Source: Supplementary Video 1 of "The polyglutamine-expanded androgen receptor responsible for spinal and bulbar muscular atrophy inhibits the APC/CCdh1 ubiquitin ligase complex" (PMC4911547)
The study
The authors use PC12 cells, a neuron-like line, with inducible human androgen receptor (AR) carrying a normal (25Q) or disease-length (107Q) polyglutamine tract, as a model of spinal and bulbar muscular atrophy. They ask how AR and its ligand dihydrotestosterone (DHT) affect cell shape, the cell cycle and APC/C activity.

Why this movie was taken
It is the normal-length (AR25Q) example from single-cell time-lapse imaging with DHT (10 nM); a companion movie shows AR107Q. Grey is transmitted light (DIC). Red is mCherry-AR25Q. Green is Dbox-GFP, a cyclin B fragment fused to GFP that is degraded when APC/C is active, so brighter green means less APC/C-dependent degradation. Single panel, 20x objective, one image every 10 min; the printed clock runs from 0 to 41 h 30 min. No scale bar. The frames carry no genotype label; the identification rests on the file's caption.

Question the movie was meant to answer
How do cell shape, division and the Dbox-GFP signal change over time in individual AR25Q cells with DHT?

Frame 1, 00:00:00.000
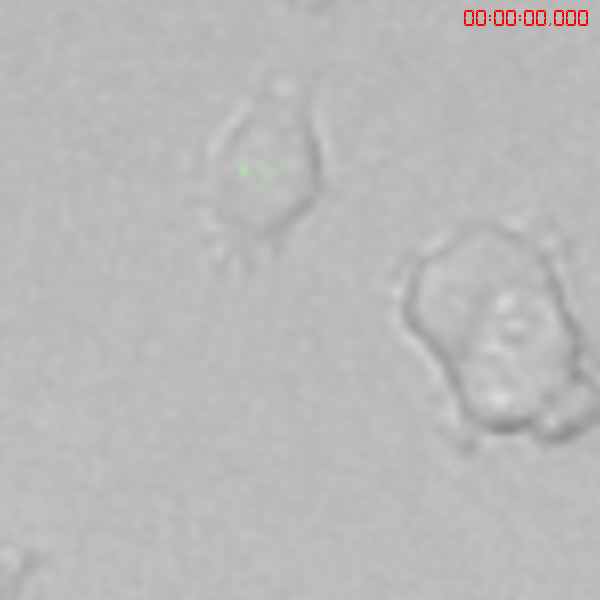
These PC12 cells are a dividing, neuron-like line that can also stop cycling and grow neurites, so their shape and cell cycle are linked. They carry inducible mCherry-AR25Q, a receptor that in other cells moves from cytoplasm to nucleus when it binds DHT and there regulates transcription. The second reporter, Dbox-GFP, follows APC/C, which ubiquitinates proteins bearing a destruction box for the proteasome. In a normal cycle, APC/C-Cdh1 keeps such proteins low through G1; they build up from S phase to mitosis, and APC/C-Cdc20 starts destroying cyclin B1 in metaphase, once the spindle checkpoint is switched off (PMC4197439). The experiment asks whether AR25Q with DHT alters that rhythm, division or cell form.

At time zero the smaller cell is in interphase, attached and tapered toward one end, with fine, filopodia-like projections at the other and no long neurite. Only faint specks of Dbox-GFP lie inside it, which fits active APC/C in G1 or a resting state, but equally a reporter that has barely begun to be expressed. No mCherry-AR25Q is detectable yet, so receptor level and location cannot be judged. The larger neighbouring mass, probably two or more cells pressed together, shows neither reporter, so only the smaller cell is informative about APC/C for now.

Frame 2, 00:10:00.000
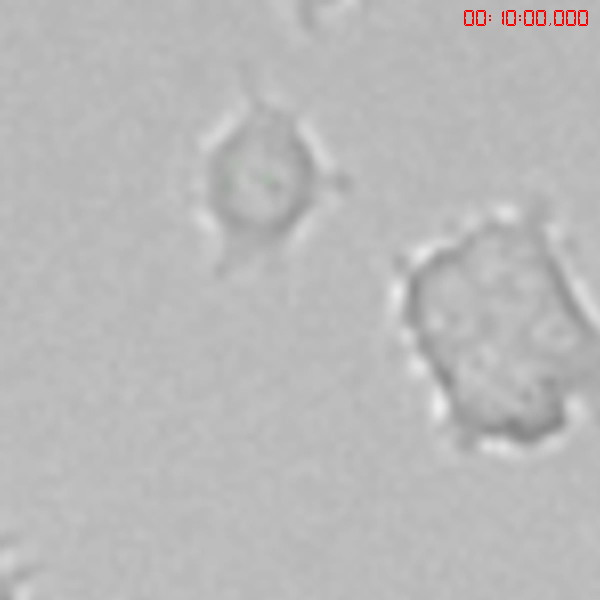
The smaller cell is remodelling its edge while staying in interphase. Over ten minutes its body becomes more compact, the fringe of fine projections gives way to a broader tapered foot, and a short process with a knobbed tip now stands out from its flank. Such turnover is probably actin-driven: protrusions extend, fail to adhere firmly and retract within minutes. It is not yet neurite growth, which in PC12 cells takes hours to days and needs microtubules to stabilise a process. Nor is it mitotic rounding, since the cell keeps its attachments.

Its Dbox-GFP specks are fainter, but so near background that I would not read this as a burst of APC/C-driven destruction; focus also shifted between frames, which could dim them and sharpen cell outlines. The neighbouring group also reshapes its margin, and the lobe at its side is no longer distinct, without any sign of division. mCherry-AR25Q remains undetectable, so these movements cannot yet be tied to the receptor.

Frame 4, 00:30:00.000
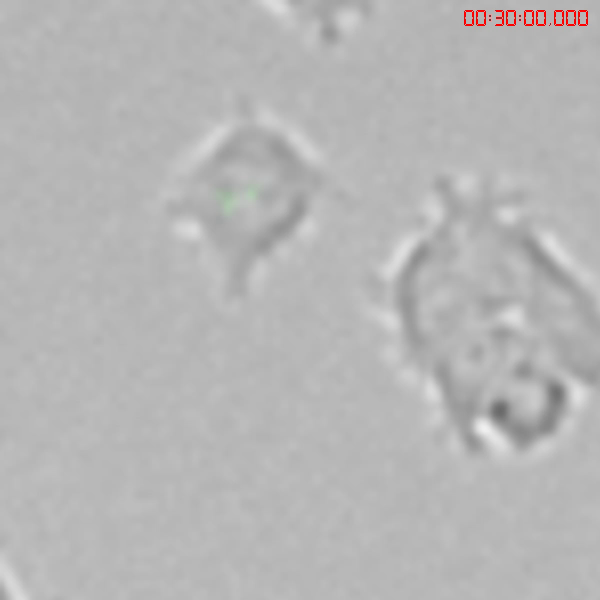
The smaller cell is cycling between contraction and re-spreading, still in interphase. By 20 min it pulled in its processes and became nearly round. By 30 min it has spread again into an angular shape, anchored at several corners, with a tapered foot opposite its original tip. Cortical actomyosin probably tightens as adhesions release, then new protrusions grip and stretch the cell. The rapid return without division argues against mitotic rounding, and the loss of the knobbed process supports its being a transient protrusion.

Its Dbox-GFP specks are now somewhat clearer, near the cell centre. That could be early reporter accumulation, but the signal is still patchy and close to threshold, so it does not yet show reduced APC/C activity. mCherry-AR25Q remains undetectable.

In the neighbouring group, a small rounded body becomes sharply outlined at one end while projections extend from the other. It may be a large bleb or a partly detached cell; no cleavage was visible.

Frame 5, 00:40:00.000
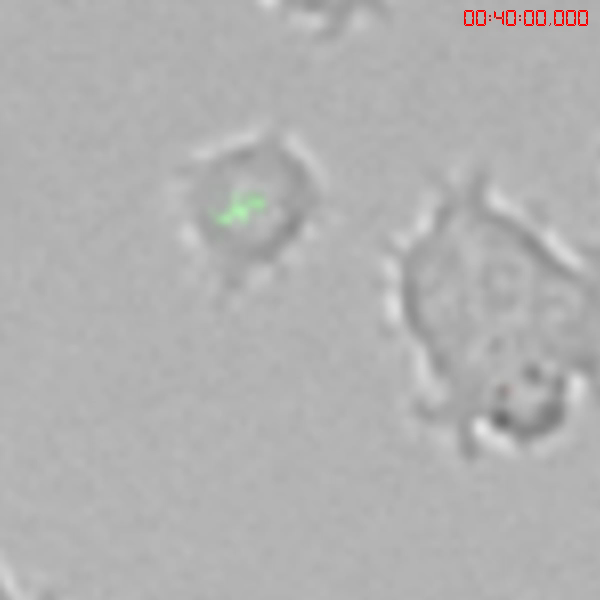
The smaller cell is accumulating Dbox-GFP, or at least concentrating it: the separate specks have brightened and joined into one patch near the cell centre, a second successive increase. If real, reporter synthesis is outpacing APC/C-dependent destruction, as expected when APC/C-Cdh1 is turned down toward S phase, but newly started expression would look the same. The cell has also contracted again, losing its angular corners and keeping only a faint remnant of its foot. A rounder cell is thicker, so the same protein would give a brighter centre. A continued rise after it re-spreads would favour true accumulation. With rounding having reversed before, this is not yet evidence of mitotic entry.

The neighbouring group keeps remodelling its edge, drawing its end projections into a narrower process and extending a small one near its rounded body. That body persists without cleavage. A barely visible mCherry speck lies at its rim, too faint and isolated to place the receptor or distinguish it from autofluorescence.

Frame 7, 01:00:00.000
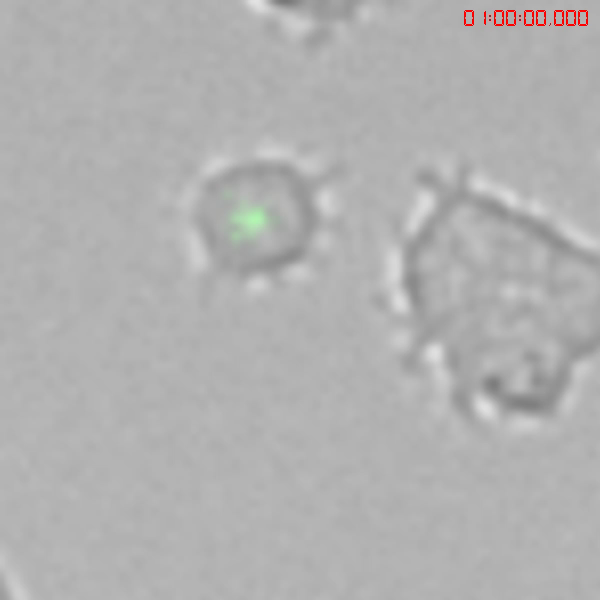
The smaller cell is holding its Dbox-GFP rather than destroying it. The central patch persists through 50 min and by one hour is more compact, with a fainter halo around it. Synthesis therefore at least keeps pace with APC/C-dependent degradation, but the gain since 40 min is small. The cell has also stayed contracted, so thickness could still account for some of the brightness, and the re-spreading test has not yet come. Its rounded state now outlasts the earlier brief contraction, but short spikes still form at its margin and no division figure is visible, so reduced adhesion in interphase remains as likely as preparation for mitosis.

In the neighbouring group, the rounded body flattens into a broader lobe continuous with the rest. This favours a cell or lobe re-spreading against its neighbours over one detaching. The mCherry speck is gone after a single frame, so it was probably noise; AR25Q remains undetectable.

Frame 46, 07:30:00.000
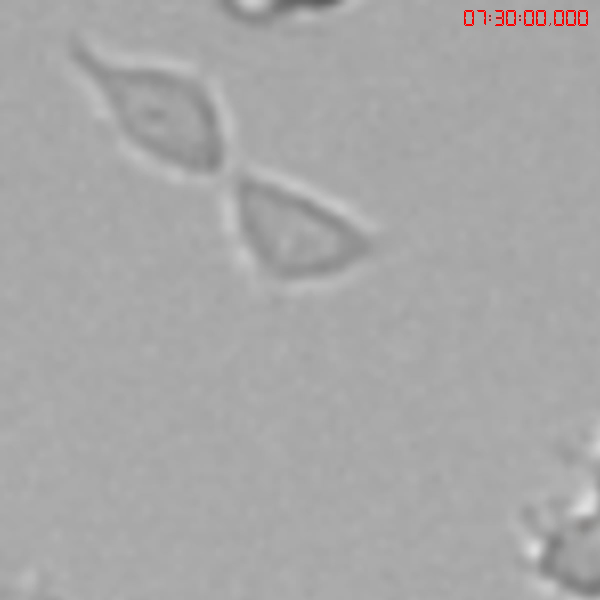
The cell completes mitosis, switching APC/C from restrained to active. First it answers the re-spreading test: from about 04:00 to 06:00 it lies tapered and two-ended while Dbox-GFP keeps gaining in a compact, probably nuclear patch, so the reporter truly accumulates, as expected through S and G2. Between 06:00 and 06:10 it rounds and the patch widens, probably as the nuclear envelope breaks down. At 06:30 the patch is about a third smaller, and at 06:40 a furrow separates two daughters without detectable reporter. Partition would halve the amount per cell but not its concentration, so this is rapid destruction, probably by APC/C-Cdc20. In human cells cyclin B1 loss begins in metaphase (PMC4197439), which would fit the dip before furrowing.

The division axis lies within about 10 degrees of the line through the mother's two processes, and the daughters extend outer processes along it within 10 to 20 min. In other cells retraction fibres carry such memory of interphase adhesion (PMC7614879). The daughters stay joined and Dbox-GFP stays absent through 07:30, consistent with APC/C-Cdh1 in early G1.

Faint mCherry-AR25Q flickers within the mother's reporter patch from 05:00 to 06:10, so she probably divided with some receptor present. A neighbour at the field's edge carries Dbox-GFP from about 02:00 to 04:00, with intermittent mCherry, then loses the reporter within ten minutes as it rounds. It stays rounded and partly out of view, so division and death cannot be told apart.

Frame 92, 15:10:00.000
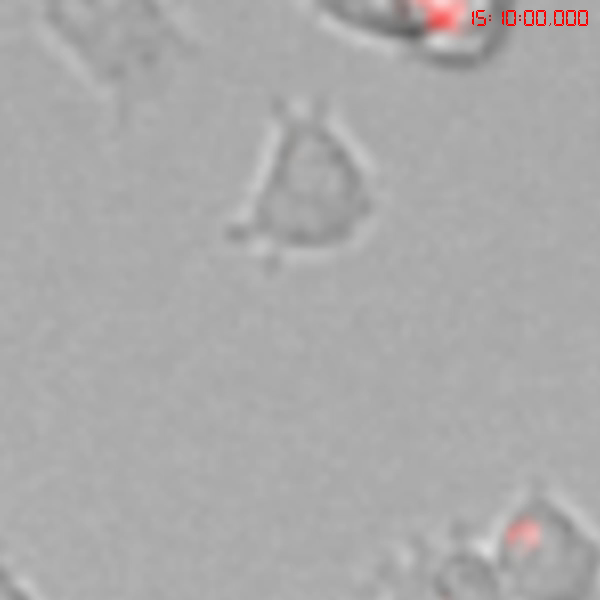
The daughters separate and stay in a prolonged low-Dbox-GFP interphase. They remain joined at 07:50, are linked by a thin strand at 08:00, and are apart by 08:10, probably through abscission as they move away. Both can be followed continuously: one becomes the central cell and its sister flattens at the field's edge. About eight hours after division Dbox-GFP is undetectable in both, consistent with APC/C-Cdh1 still active in G1, although weak reporter synthesis would look the same.

The central daughter first pulls in its long taper and stays compact, at times nearly round, from about 08:10 to 10:40. It does not divide or regain Dbox-GFP, so this is loss of spreading rather than mitosis, probably contractile tension outweighing weak adhesion. It spreads again by 11:50, and over the last hour shifts between ovoid and triangular outlines with short, knob-tipped projections turning over, without neurite growth.

A small mCherry-AR25Q patch recurs in this cell from about 08:50 to 11:30, while it is compact, and fades to an occasional speck once it flattens. Low receptor is therefore probably present, but near threshold, where a thicker cell is easier to detect. A spread neighbour keeps a compact, off-centre patch for the last three hours, so expression differs between cells; without a nuclear marker its compartment is unclear. The brightest neighbours are rounded and refractile, so autofluorescence from dying cells is possible.

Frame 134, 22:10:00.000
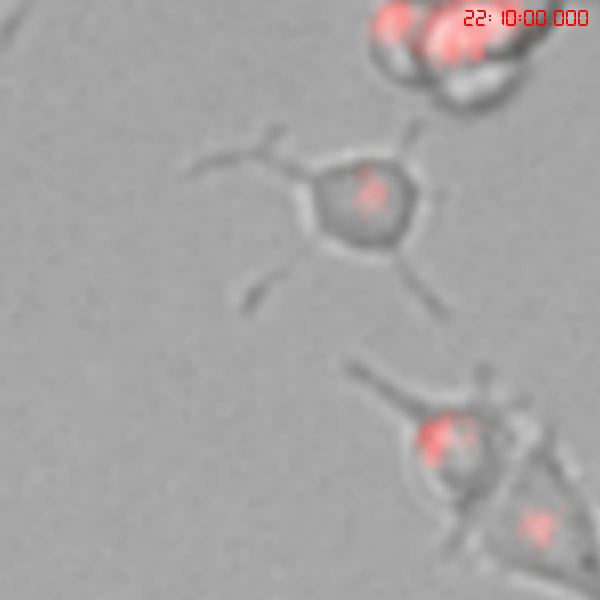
The central daughter turns from a flat, pointed cell into a stellate one, largely by withdrawing its body from anchored tips. From about 15:30 its corners sharpen, and by 18:50 it is broad and thin. Between 18:50 and 19:10 the body contracts to a compact polygon while the ends of its corners stay put, leaving slender processes behind within minutes. Actomyosin tension against a few strong adhesions would do this; neurite outgrowth by tip advance would be much slower. Later changes do include growth: one process becomes branched, reaches about a body length and persists through the last hour, implying probable microtubule support, while another lengthens and a side process retracts. The form is neuron-like, but shape alone does not prove differentiation.

mCherry-AR25Q reappears as specks when the body compacts and is a reproducible patch from about 21:10, fitting induced receptor that accumulates, possibly in the nucleus, as well as a thicker cell that shows it better. Receptor and processes coincide, but causation is open: PC12 cells also carry low endogenous, extranuclear AR, and androgen alone promotes neurites in them (PMC9913450).

Dbox-GFP remains undetectable in every cell in view, consistent with APC/C-Cdh1 holding the daughter in G1 or G0, if it still makes reporter. A neighbour with a stout process carries a brighter, off-centre AR25Q signal, so receptor level varies between cells.

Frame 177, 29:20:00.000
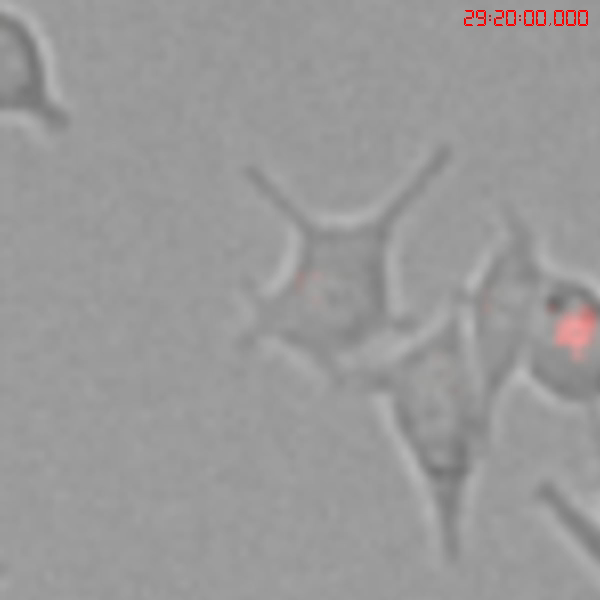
The central daughter keeps a multipolar form but cycles between compact and flattened states between the same anchored tips. By 26:50 its body has spread into a thin sheet that fills the space between its two longest processes, and by 27:50 it has drawn back and exposed them again with their ends in nearly the same places. These processes are therefore at least partly traces of adhesion left by a moving body, though microtubules may stiffen them. In the last hour it flattens again, widens on the opposite side, extends short spikes and meets a tapered neighbour, probably through actin-driven spreading and new adhesion. There is no net elongation of the arbor.

mCherry-AR25Q follows these shape changes: the patch is clear while the body is compact, vanishes from about 26:30 to 27:20, returns from 27:30 and nearly disappears again at 29:10 to 29:20. A rounded neighbour likewise loses most of its bright patch as it flattens between 24:10 and 24:50. Thinning probably spreads the receptor below detection, so this does not show loss. The patch lies to one side of a rounded, nucleus-like structure, but Dbox-GFP was displaced the same way in the round mitotic cell, so a channel offset leaves nuclear AR possible. A granule-containing neighbour keeps a much stronger patch.

Dbox-GFP remains undetectable and this cell does not divide, still fitting APC/C-Cdh1 activity in G1/G0 or weak reporter expression.

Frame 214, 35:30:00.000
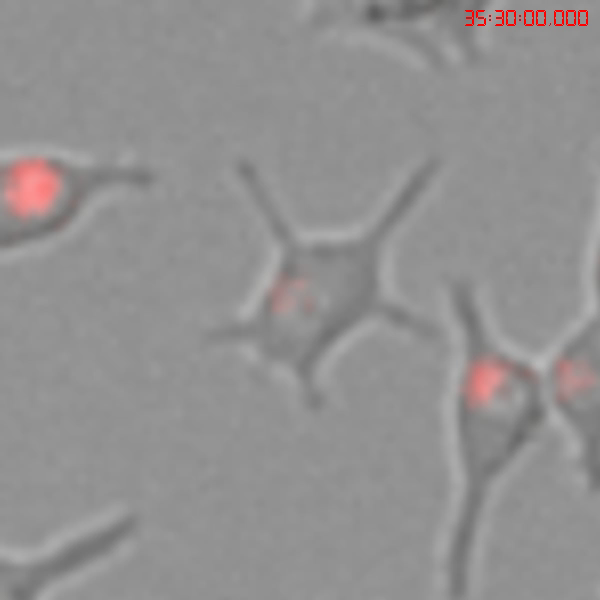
The central daughter is maintaining a stable multipolar form rather than building a larger arbor. Its two long processes keep about the same length and tip positions as six hours ago, consistent with firm adhesion and microtubule support. Its contact with the tapered neighbour narrows to slender links and is gone by about 33:20, leaving a side process, and the ruffling opposite edge resolves into short processes by 35:30, probably through actin turnover and selective adhesion.

mCherry-AR25Q returns by 29:30, so its near-disappearance at 29:20 was not lasting receptor loss, and its patch is larger from about 33:30 to 35:20 than at the start of the interval, as expected if receptor keeps accumulating. Several neighbours carry compact, stronger patches. The brightest had shown a long process at 34:00 with its body mostly out of view; by 34:10 its body has advanced toward the tip and rounded, and over the next hour the process lengthens again. Its full shape is cut off by the field's edge, so its brightness cannot be compared fairly with its number of processes. The patches sit toward the same side of the rounded, nucleus-like structures in different cells, as expected from a channel offset, so nuclear AR remains possible.

Dbox-GFP remains undetectable and this cell does not divide, still consistent with G1/G0 or weak reporter expression.

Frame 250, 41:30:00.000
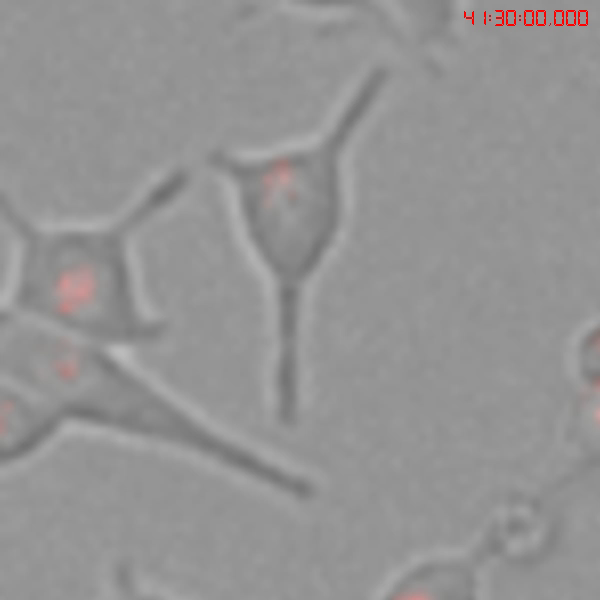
The central daughter rebuilds its star-shaped arbor into a simpler, more polarised form by exchanging processes rather than keeping the longest. The side process toward the former neighbour is gone by 37:40 and a short one on the other flank by about 39:20. The two long processes of 35:30 fare no better: one shortens to a stub and the other is lost by about 40:00. In its place grows a new process that emerged from the edge between them after about 37:30. At the opposite end a formerly short process becomes the longest, mainly because the body withdraws while its tip stays almost fixed. Two opposed processes and a stub remain by 41:30 and barely change over the last hour, so microtubules probably stabilise them. This is a neuron-like shape, but proves no mature neurite identity.

mCherry-AR25Q persists weakly and off-centre here. In the angular neighbour it largely overlaps a nucleus-like structure, compatible with nuclear receptor. That neighbour and a tapered cell close their gap and make contact by about 41:10. Elsewhere, a process linking two cells thins abruptly after 41:10, probably through retraction under tension.

Dbox-GFP remains undetectable in the field, consistent with APC/C-Cdh1 in G1/G0. Yet PC12 cultures often take days to double, so about 35 hours without a second division in this daughter does not prove arrest, especially with reporter synthesis unknown.

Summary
PC12 cells couple shape to the cell cycle, while APC/C removes destruction-box proteins from metaphase through G1. In the first hour one interphase cell contracted and re-spread as its Dbox-GFP rose from specks to a central patch. The reporter kept rising while the cell was spread, so it truly accumulated. The cell rounded by 06:10, its reporter patch had shrunk by 06:30, and at 06:40 it cleaved with no reporter left, as expected if APC/C-Cdc20 switched on. The daughters flattened by 07:30 and parted by 08:10.

One daughter can be followed to the end. It stayed compact until about 10:40, spread, and became star-shaped after 18:50 when its body contracted away from anchored tips. It flattened and compacted again around 27:00 between nearly the same tips, then by 41:30 exchanged processes for a simpler, two-ended form. Adhesion and actomyosin tension probably set this shape, with microtubules supporting the survivors. Faint mCherry-AR25Q was present from about 05:00, recurred in the compact daughter and was reproducible by 22:10, consistent with induced accumulation. A channel offset and no nuclear marker leave its compartment unproven. Dbox-GFP was not seen again in any cell.

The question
Partly. One cell shows the cycle clearly: Dbox-GFP rises (00:00 to 06:10), disappears by cleavage (06:40) and stays undetectable in its followed daughter for about 35 hours without a second division. A second cell, at the field's edge, lost Dbox-GFP as abruptly at 04:10, but its fate was hidden. The process-bearing, AR25Q-positive, Dbox-GFP-low daughter (22:10 to 41:30) fits sustained APC/C-Cdh1 activity in G1 or G0, though lost reporter synthesis would look the same. In the AR107Q companion a cell also cleaves at 06:40, and Dbox-GFP is visible again in its progeny by 27:40; here it never returns. That is one example of each. With no untreated or receptor-free cells, the movie cannot attribute shape or cycle exit to AR25Q and DHT. Androgen can also promote neurites through PC12 cells' own AR (PMC9913450).

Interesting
First, the mother's two processes at 05:50 predicted the division axis to within about 10 degrees, and the daughters re-spread along the same line by 07:00. Retraction fibres may carry this memory, as in other cells (PMC7614879). The geometry is clear, but it is one division. Measure axes before and after many divisions on adhesive patterns.

Second, many processes appear when the body moves rather than when tips grow. They emerged within minutes at 19:10, were covered and re-exposed between 26:30 and 27:50, and one became the longest by 41:30 with its tip almost fixed. I am confident of the movement, less of the cause. Label focal adhesions and microtubules, then test a myosin II inhibitor and low-dose nocodazole.

Third, receptor brightness follows body shape: the daughter's patch vanished while it was flat (26:30 to 27:20) and returned as it compacted. Brightness in one image plane therefore may not report abundance, and dimmer cells need not carry less receptor. Focus could contribute. Image whole-cell volumes with a nuclear marker and a constitutive reporter, with and without inducer and DHT.

